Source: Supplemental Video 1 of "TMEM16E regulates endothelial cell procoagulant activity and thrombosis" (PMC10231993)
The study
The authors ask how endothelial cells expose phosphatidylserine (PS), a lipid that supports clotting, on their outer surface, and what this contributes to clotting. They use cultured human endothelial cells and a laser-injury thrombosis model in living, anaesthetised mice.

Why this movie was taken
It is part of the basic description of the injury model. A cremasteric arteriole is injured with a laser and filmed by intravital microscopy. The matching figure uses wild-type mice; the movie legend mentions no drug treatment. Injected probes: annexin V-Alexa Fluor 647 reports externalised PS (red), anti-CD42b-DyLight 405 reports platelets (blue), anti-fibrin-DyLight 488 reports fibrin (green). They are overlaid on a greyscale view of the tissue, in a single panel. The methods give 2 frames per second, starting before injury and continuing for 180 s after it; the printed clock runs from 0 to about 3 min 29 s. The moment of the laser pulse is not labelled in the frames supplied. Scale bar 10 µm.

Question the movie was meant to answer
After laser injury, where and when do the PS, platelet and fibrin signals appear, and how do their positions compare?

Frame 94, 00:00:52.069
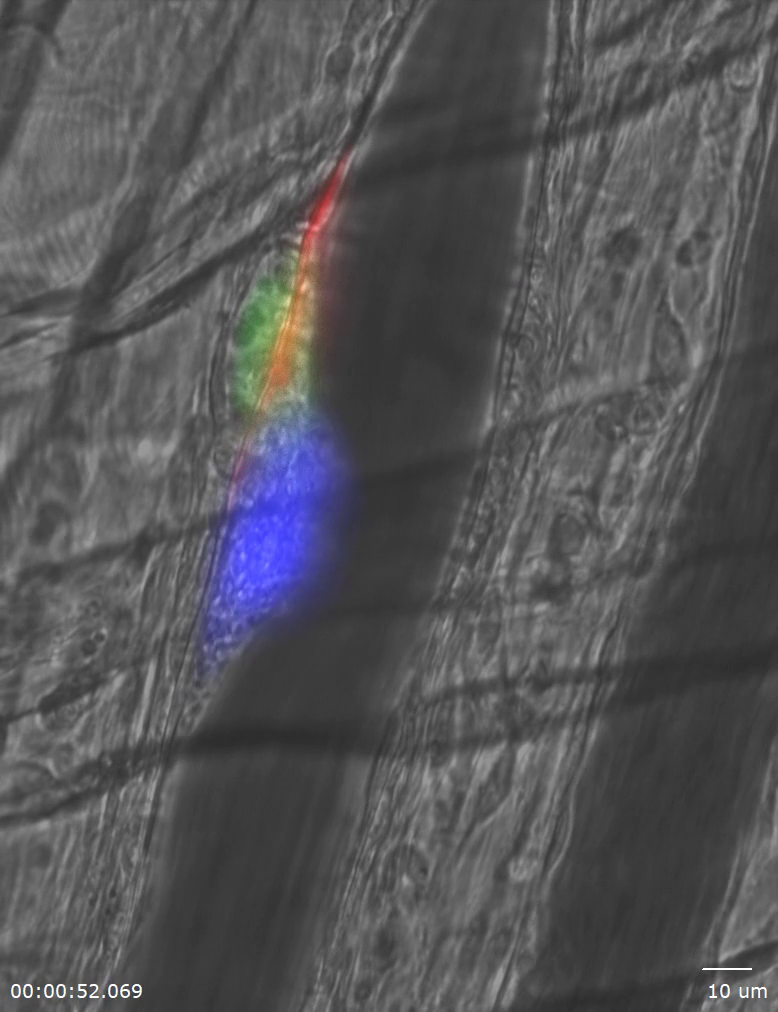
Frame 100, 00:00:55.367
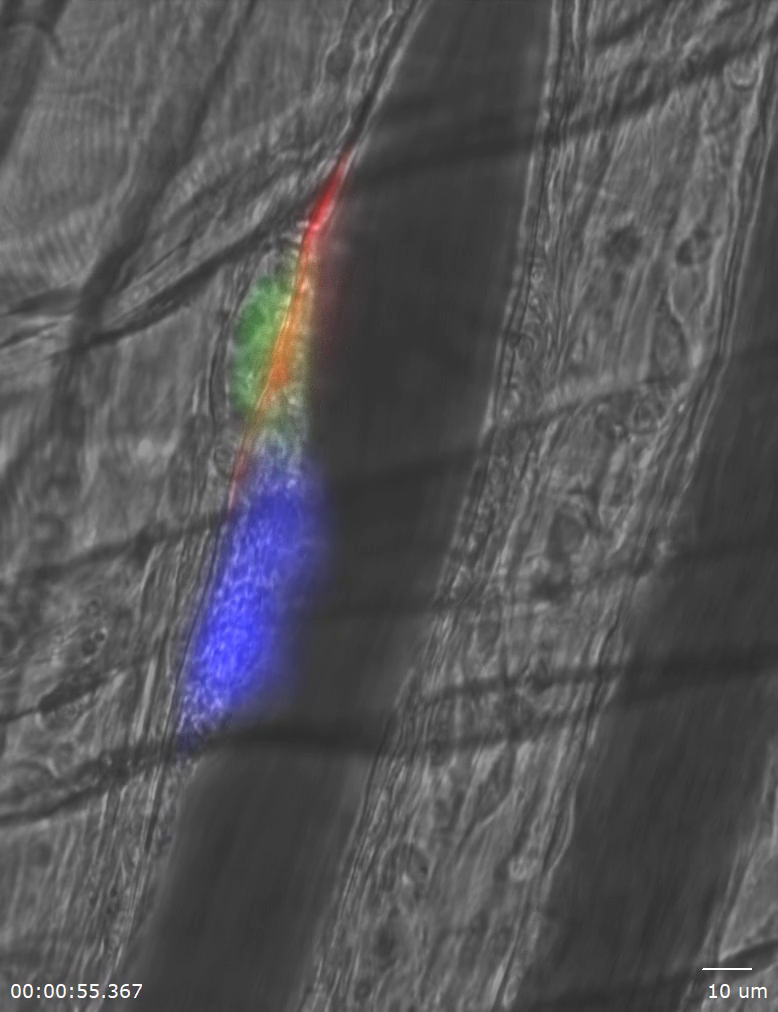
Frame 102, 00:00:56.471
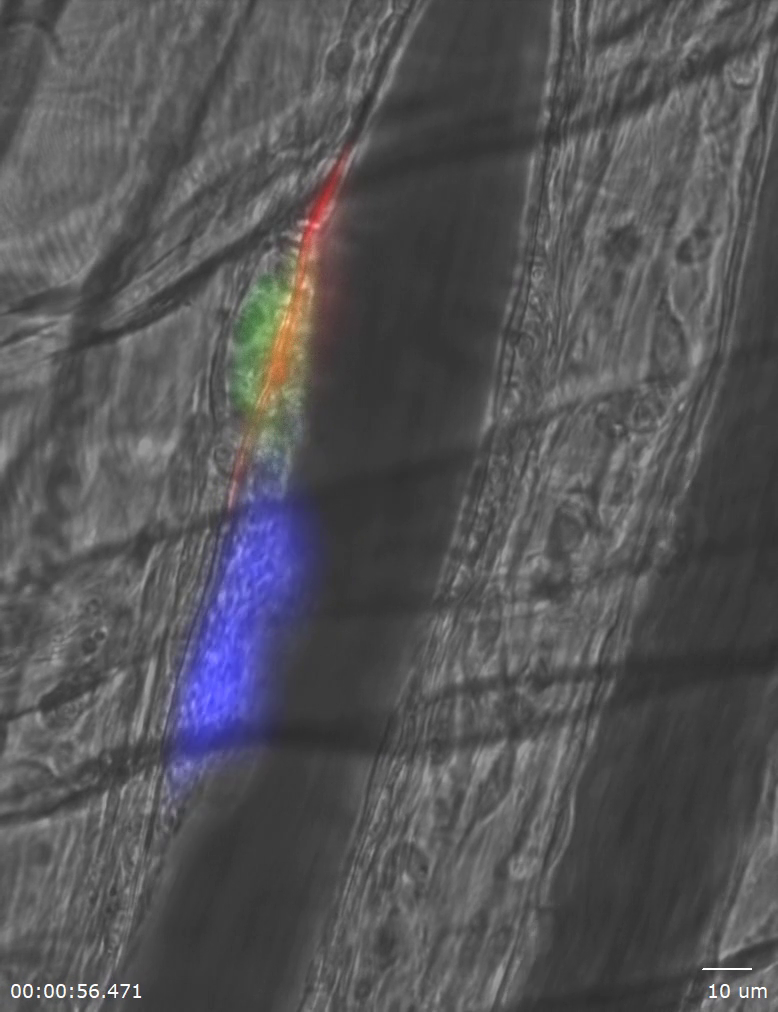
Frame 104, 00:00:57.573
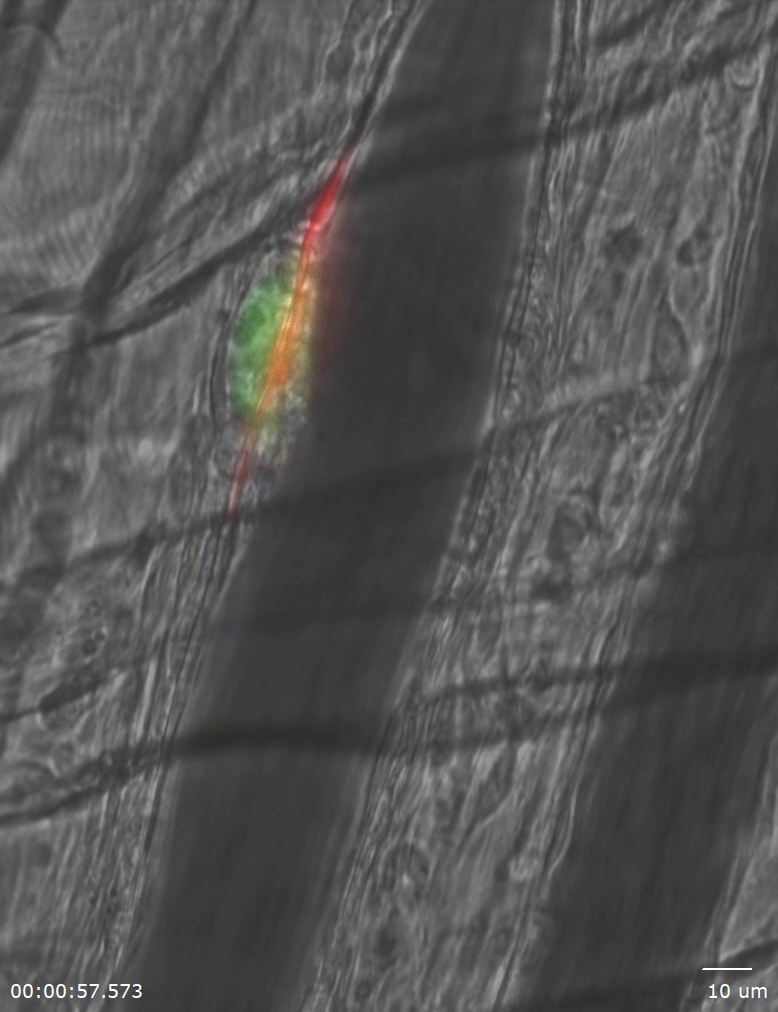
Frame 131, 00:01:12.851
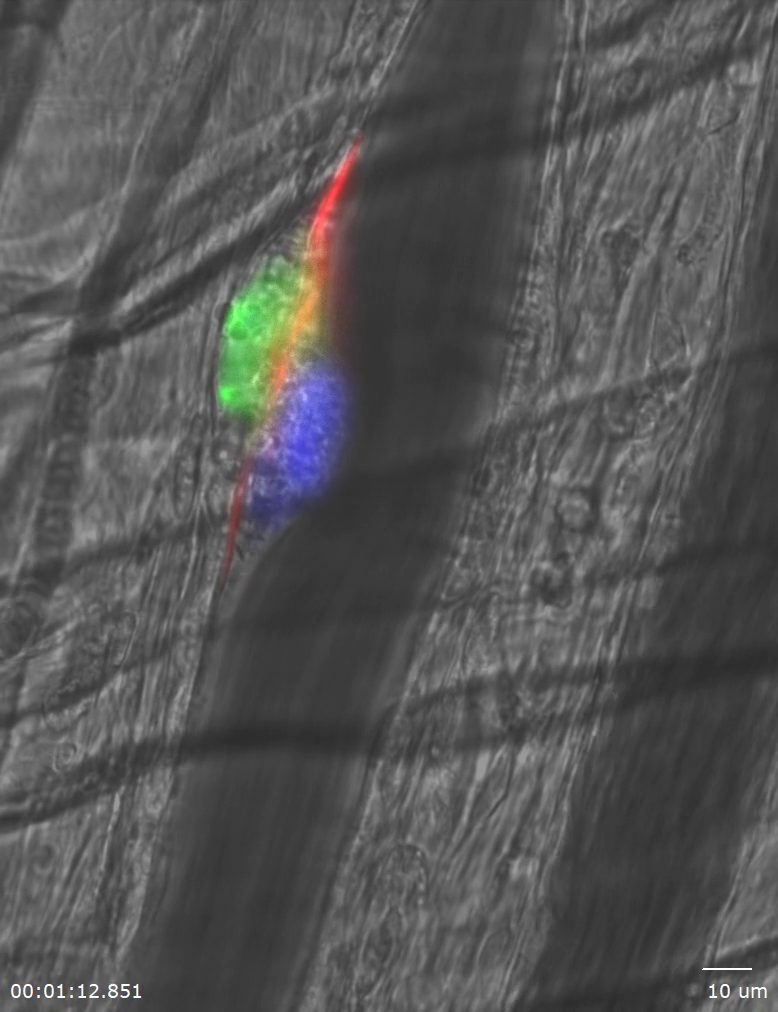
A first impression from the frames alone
The platelet mass that stays is seated about 15-20 µm further upstream, on the fibrin/PS face, than the mass that embolised. Frames: just before it slides away (frame 94), the third mass begins at the downstream edge of the fibrin pocket and barely overlaps it. The fourth plug (frames 147-219) lies across most of the pocket's luminal face, against the annexin V line, and holds to the end. Between the two, the upstream platelet edge shifts by roughly 15-20 µm relative to the fibrin pocket. Established: fibrin and thrombin-rich surfaces can support platelet adhesion and activation. Inference: where a platelet mass is seated relative to the fibrin/PS surface may decide whether it anchors or embolises, even though fibrin does not visibly fill the plug. The earlier notes record upstream growth but do not link position to stability. There is one vessel, the second mass overlapped fibrin somewhat and was still lost, and a focus shift near 62 s falls between the two masses.

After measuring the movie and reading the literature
Lasting platelet plug grew upstream over fibrin pocket
In one injured mouse arteriole, the single platelet clump that stayed grew back upstream over the fibrin pocket while the large clump before it did not, but an earlier, smaller clump sat at least as far upstream and was still swept away, so position alone does not explain which clump stays.

Limits first. This is one vessel with one retained mass and two measurable lost masses. The tests that would establish a cause, many vessels, z-stacks, flow and blockade with embolus counts, are not possible here. The one test that could be run, comparing all three masses at matched size and age, came out against position alone.

What is seen. After laser injury the arteriole sheds platelet masses before keeping one. With 4.95 px/µm, the retained mass's upstream edge lies 18 µm (frame 147) to 29 µm (frame 195) upstream of the third mass's edge at frame 94. The shift persists at equal area, 5-19 µm, and far exceeds edge scatter and drift. Platelets cover 18-28 µm of the fibrin face at frames 147-375, against 2-4 µm and then none in the third mass. A brightness step at frames 111-116 inflates fibrin intensity but hardly moves its borders.

How it arises. The retained mass was not founded further upstream. It began slightly downstream of the third mass's front and had less overlap at 3 s. It then grew upstream at 0.6-0.9 µm/s, whereas the third front stood still for about 20 s and then slid away. Later the retained mass also gave ground upstream and stretched downstream.

What speaks against the idea. On one fixed tissue reference the second mass overlapped the fibrin site by 8-10 µm at 2,000-7,000 px, like or more than the retained mass at that size (3-11 µm). Its front also advanced briefly, yet it was lost. In the paper, lowering fibrin or PS in TMEM16E-/- mice, or fibrin with annexin V, left platelet accumulation unchanged.

My reading, inferred: the wall matured. Fibrin and annexin V were far lower under the second mass than just before the fourth, even before the brightness step. This separates the second mass from the fourth well but the third from the fourth poorly, where fibrin had risen only about 11%. Contact as anchor, and chance or flow, remain open.

The paper's opened intravital figures and supplementary figures 5-8 do not analyse this. Figure 3A, matched by eye, skips the loss and shows two masses as if one. The nearest opened work links less fibrin or thrombin to more emboli in this model, and a simulation places thrombin generation upstream. A force-balance stability paper was unreadable. What is left as new is one descriptive case.

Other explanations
1) Contact with the fibrin/PS face anchors the mass, the first reader's idea (about 20%). For: third against fourth, 1 pair; the fourth's early retreat (0.5 µm/s, frames 195-210) stalled with about 24 µm of overlap left; benzbromarone lowers PS, fibrin and platelets together. Against: the second mass had 8-10 µm overlap, equal to the fourth at that size, and was lost; long contact may be the result of persisting; lower fibrin/PS without lower platelet accumulation in TMEM16E-/- and annexin V experiments. The PS part is not separable: the third mass also lay along annexin V-positive wall and blue overlay dims red. A rescue is possible: the second mass touched the site before much fibrin or PS had formed, so position may matter only on a mature surface; this is untested.

2) Chance, flow or plug geometry (about 25%): shedding is normal in this model (PMC6899896); the last mass is by definition the retained one; flow not measured; filming ends at about 3.5 min. 

3) Focus or display artefact (about 5%): a brightness step exists, but borders move much less than the effect. Out-of-plane contact of the third mass is not excluded in widefield.

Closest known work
PMC6899896 (opened), nearest: same laser-injury model; less fibrin in Bambi-/- and hirudin-treated mice goes with more emboli. Same: thrombin/fibrin stabilise the mass. Left as new: frame-by-frame position of successive masses in one vessel, descriptive, n = 1.

PMC13004377 (opened): simulation of such thrombi fits best with thrombin generation in the upstream half of the injury; thrombin-activated platelets retained, ADP-only ones detach; growth, shrinkage, stabilisation. Same: nearness to the thrombin source governs retention. Differs: computed, no successive masses compared.

PMC10912926 (force balance ratio as predictor of thrombus stability): NOT readable, known only from a citation; may already hold a contact-based criterion.

PMC5636895, PMC5838801 (abstracts in search only): platelets bind fibrin via αIIbβ3 and GPVI; plausibility only.

PMC10231993: source, opened in passages.

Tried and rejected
Drift as cause: rejected. Focus step as cause of the edge shift: rejected; as a contributor to fibrin brightness: not rejected. Size alone, third against fourth: rejected. Age alone: rejected after about 5-10 s. Founding seat further upstream: rejected. Position alone as predictor: contradicted by the second mass. Upstream front advance as unique to the retained mass: rejected, the second also advanced. Texture tracking of slip against erosion: correlations about 0.3-0.65 in most windows, contaminated by static tissue; not used. Annexin V contact under platelets: unreliable because of overlay blending.

